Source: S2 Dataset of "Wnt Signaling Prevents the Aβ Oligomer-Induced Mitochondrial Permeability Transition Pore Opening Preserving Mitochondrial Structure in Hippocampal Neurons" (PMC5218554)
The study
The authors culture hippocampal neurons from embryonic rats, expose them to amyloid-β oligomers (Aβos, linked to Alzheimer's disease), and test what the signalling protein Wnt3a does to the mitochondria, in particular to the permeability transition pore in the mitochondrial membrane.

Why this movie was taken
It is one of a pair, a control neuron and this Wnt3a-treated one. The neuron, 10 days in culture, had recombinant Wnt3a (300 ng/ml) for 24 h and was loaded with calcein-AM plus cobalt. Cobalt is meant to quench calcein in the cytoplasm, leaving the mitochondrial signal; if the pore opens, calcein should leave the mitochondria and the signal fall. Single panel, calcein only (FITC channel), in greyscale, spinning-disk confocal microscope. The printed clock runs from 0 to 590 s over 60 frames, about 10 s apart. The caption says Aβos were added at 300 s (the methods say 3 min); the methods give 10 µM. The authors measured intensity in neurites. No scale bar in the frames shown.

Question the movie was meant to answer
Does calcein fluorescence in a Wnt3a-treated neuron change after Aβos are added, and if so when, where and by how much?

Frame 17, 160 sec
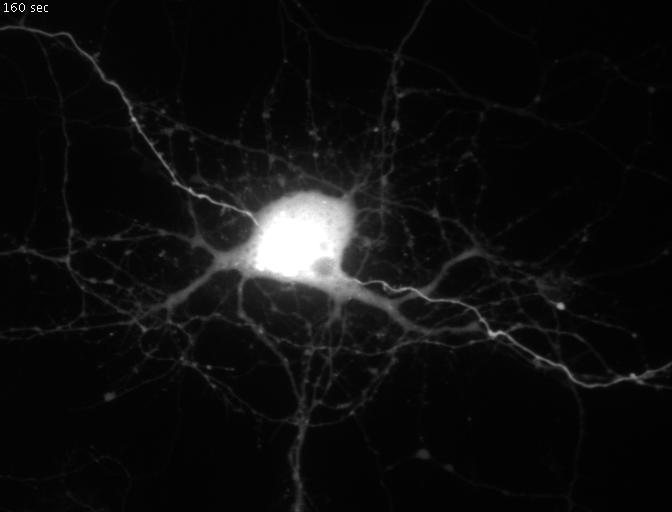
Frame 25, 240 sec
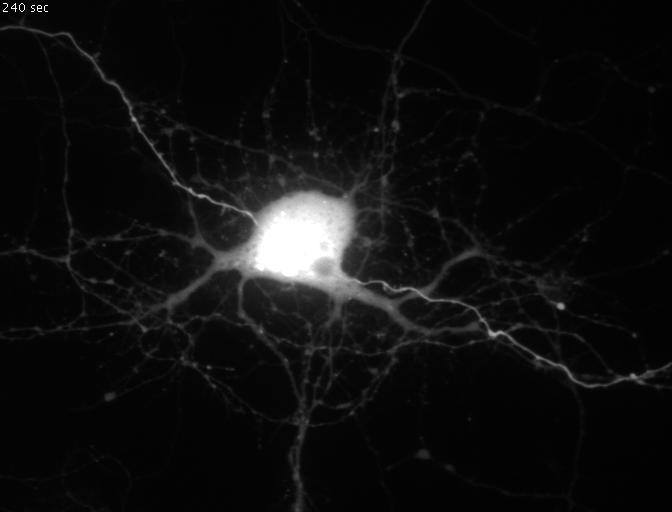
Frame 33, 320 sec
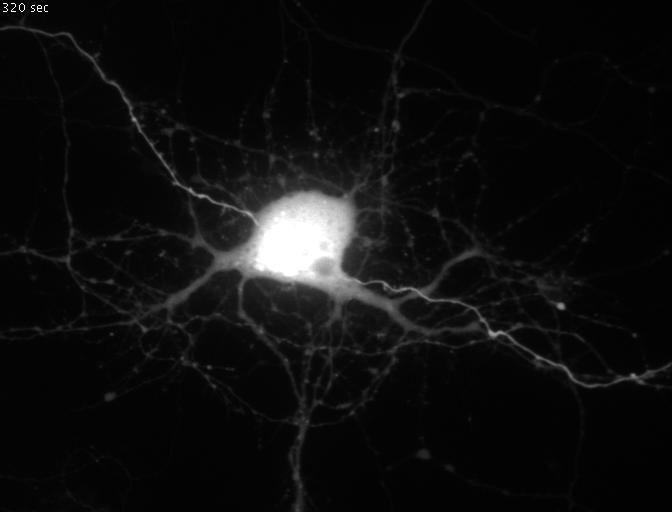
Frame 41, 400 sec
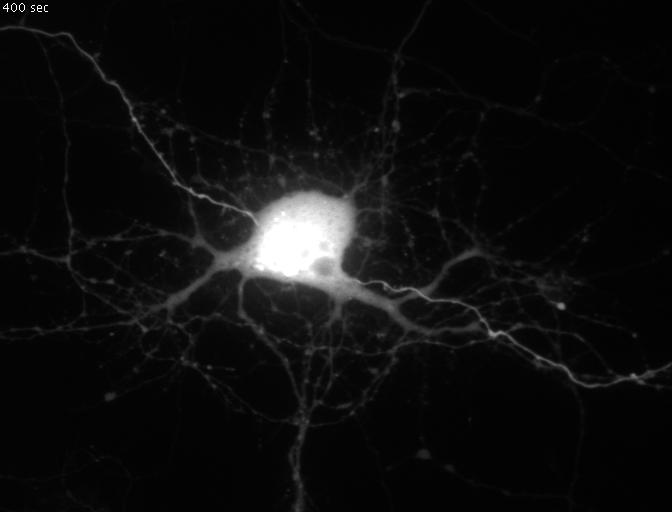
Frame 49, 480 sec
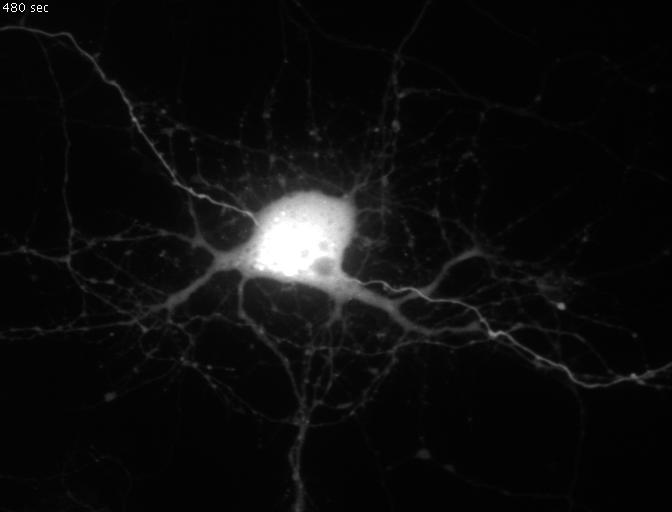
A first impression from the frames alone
Calcein loss depends on neurite calibre: thin processes drain much faster than thick dendrites of the same neuron. Seen in frames: the two long thin processes and the faint fine neurites dim steadily while the thick dendrites look nearly unchanged. My earlier measurements put the long processes at about 69% and 75% of their start, the faint neurites at about 58-64% and the dendrites at about 87-92%. Outer stretches of the long processes lose more than stretches near the soma. Established knowledge: uniform bleaching removes a similar fraction everywhere, while flux across the plasma membrane scales with surface-to-volume ratio. Inference: dye export or cobalt entry, with refilling from the soma, could set the pattern; pores opening mainly in thin processes, perhaps axons, also fits. Whole-neurite intensity would then depend on which calibres are chosen, which matters for reading this assay.

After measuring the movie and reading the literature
Thin neurites lose dye unequally; thickness is unproven
In one Wnt3a-treated culture, 9 of 10 thin nerve processes lost more dye than all five thick dendrites, but equally thin processes ranged from about 5% to 60% loss, so thickness alone does not explain it and the cause is untested.

Tests that would decide the cause (axon marker, probenecid, cobalt-free, vehicle, CsA) cannot be run here. What follows is one cell plus one control movie.

The first reader saw long thin and faint neurites dim while thick dendrites stayed bright, and proposed that calibre sets the loss. The dimming is real: 5 of 5 thick dendrites keep more than 0.80 of their starting signal and 9 of 10 thin processes keep less. Profiles barely widen and added blur predicts about 1%, though loss of sectioned signal from focus drift is not fully excluded.

Calibre as a graded rule is not shown. In 83 thin segments width does not predict loss, before (rho 0.12) or after (0.05) removing distance from the soma; distance does (-0.45). One thin neurite keeps 0.95 and another of similar width 0.61-0.68. Near the soma, 5 of 12 thin segments keep at least 0.85 and 5 of 12 less than 0.70. In the control movie width predicts nothing (rho 0.00), yet 12 processes of similar width end between 0.60 and 0.99. But thin widths are near the optical limit, and the thick/thin contrast still fits the first reader's idea, so it is not excluded.

I favour, at 45%, a mixture of cells: thin processes not in free exchange with this soma. Each long process has already lost about 28% beside a soma rim that lost 11%, and freely diffusing dye should smooth that step; this relies on slowed dye diffusion, an assumed value and an image scale read from a figure. Against it, the two long ends are not especially alike in time course (rank 16 of 105), and their link to the soma is hidden by saturation.

Much of the signal is probably cytosolic: dye fills shafts and soma here, while digitonin-treated cells in Fig 2 show puncta. Whether dye is exported, quenched or released from mitochondria is untested.

The long processes turn down at frame 20, after a disturbance at frame 14 in both movies that may be the Aβ addition. Several faint neurites fall from the start and control onsets scatter, so a response to Aβ is not shown.

The source averages neurites in Figs 1, 2 and 6 and reports near-constant signal under Wnt3a. The nearest opened paper, PMC5487341, shows calcein/cobalt loss without pore opening in heart cells. Here only the unequal loss among processes is added, as a caution on choosing neurites.

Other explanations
(1) Surface-to-volume efflux or cobalt entry with soma refilling (first reader), 25%. For: 5 of 5 thick against 9 of 10 thin, and greater loss with distance (rho -0.45 after width). Against: no graded width effect in thin segments, none in the control, a step at the soma, weak gradient along each process. Not excluded, as thin widths are unresolved.
(2) Release triggered by Abetaos mainly in axons (pores or plasma-membrane damage), 15%. For: both long processes break at frame 20 after a disturbance at frame 14. Against or untested: no vehicle or CsA movie; F1 and F3 fall from frame 1; control break frames scatter from 5 to 33 in 12 processes, so no common onset.
(3) Focus drift through an optically sectioned plane, 12%. For: sharpness falls 1.46->1.07; width change correlates with loss in the control (rho 0.28, p=0.0004). Against: main movie rho 0.11, p=0.31; 21 segments with width stable within 5% still fall below 0.7; blur predicts about 1%.
(4) Uniform bleaching as sole cause, 3%: contradicted by unequal loss and late break; may add to the shared 5-10% loss.

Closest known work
Nearest opened: PMC5487341 (passages): in cardiomyocytes calcein/cobalt signal changes without the pore because an ionophore carries cobalt. Same: calcein loss need not mean pore opening. Differs: no neurites, no comparison among processes. Left as new: only the description that, in one neuronal field, processes of similar apparent width lose very different fractions. 
PMC5218554 (opened): source; averages neurites. PMC3192802 (passages): dye diffusion in dendrites, used for the exchange estimate; no calcein loss. PMC6085471 (passages): Abeta perforates membranes of HEK cells and neurons; no calcein or axon/dendrite comparison. PMC3142157, PMC2033905 (abstracts only): transporters affect calcein-AM, not in neurites. Nine searches (one returned off-topic papers) found no paper on calcein loss by neurite calibre or process; titles and abstracts only.

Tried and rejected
Pooled-pixel width trend: not independent, disappears at segment level. Varicosity versus shaft: 0.70/0.71 and 0.74/0.68, no consistent difference. Two long ends as one axon: same break frame, but only rank 16 of 105 in curve similarity, so no longer claimed. Neighbour pairs of equal width: median difference 0.10 against about 0.07 expected from noise (main), 0.17 against 0.11 (control): modest, so unequal loss rests mainly on long traces. Control brightness effect is opposite to the main movie (brighter loses more, rho -0.51; main 0.05), and distance has no effect in the control (0.05), so neither generalises. Blur as cause: rejected. Common onset at addition in the control: not found. Matching this neuron to the Fig 1A Wnt3a panel: no match by eye. Correction: my first version said ten searches and excluded calibre too firmly.

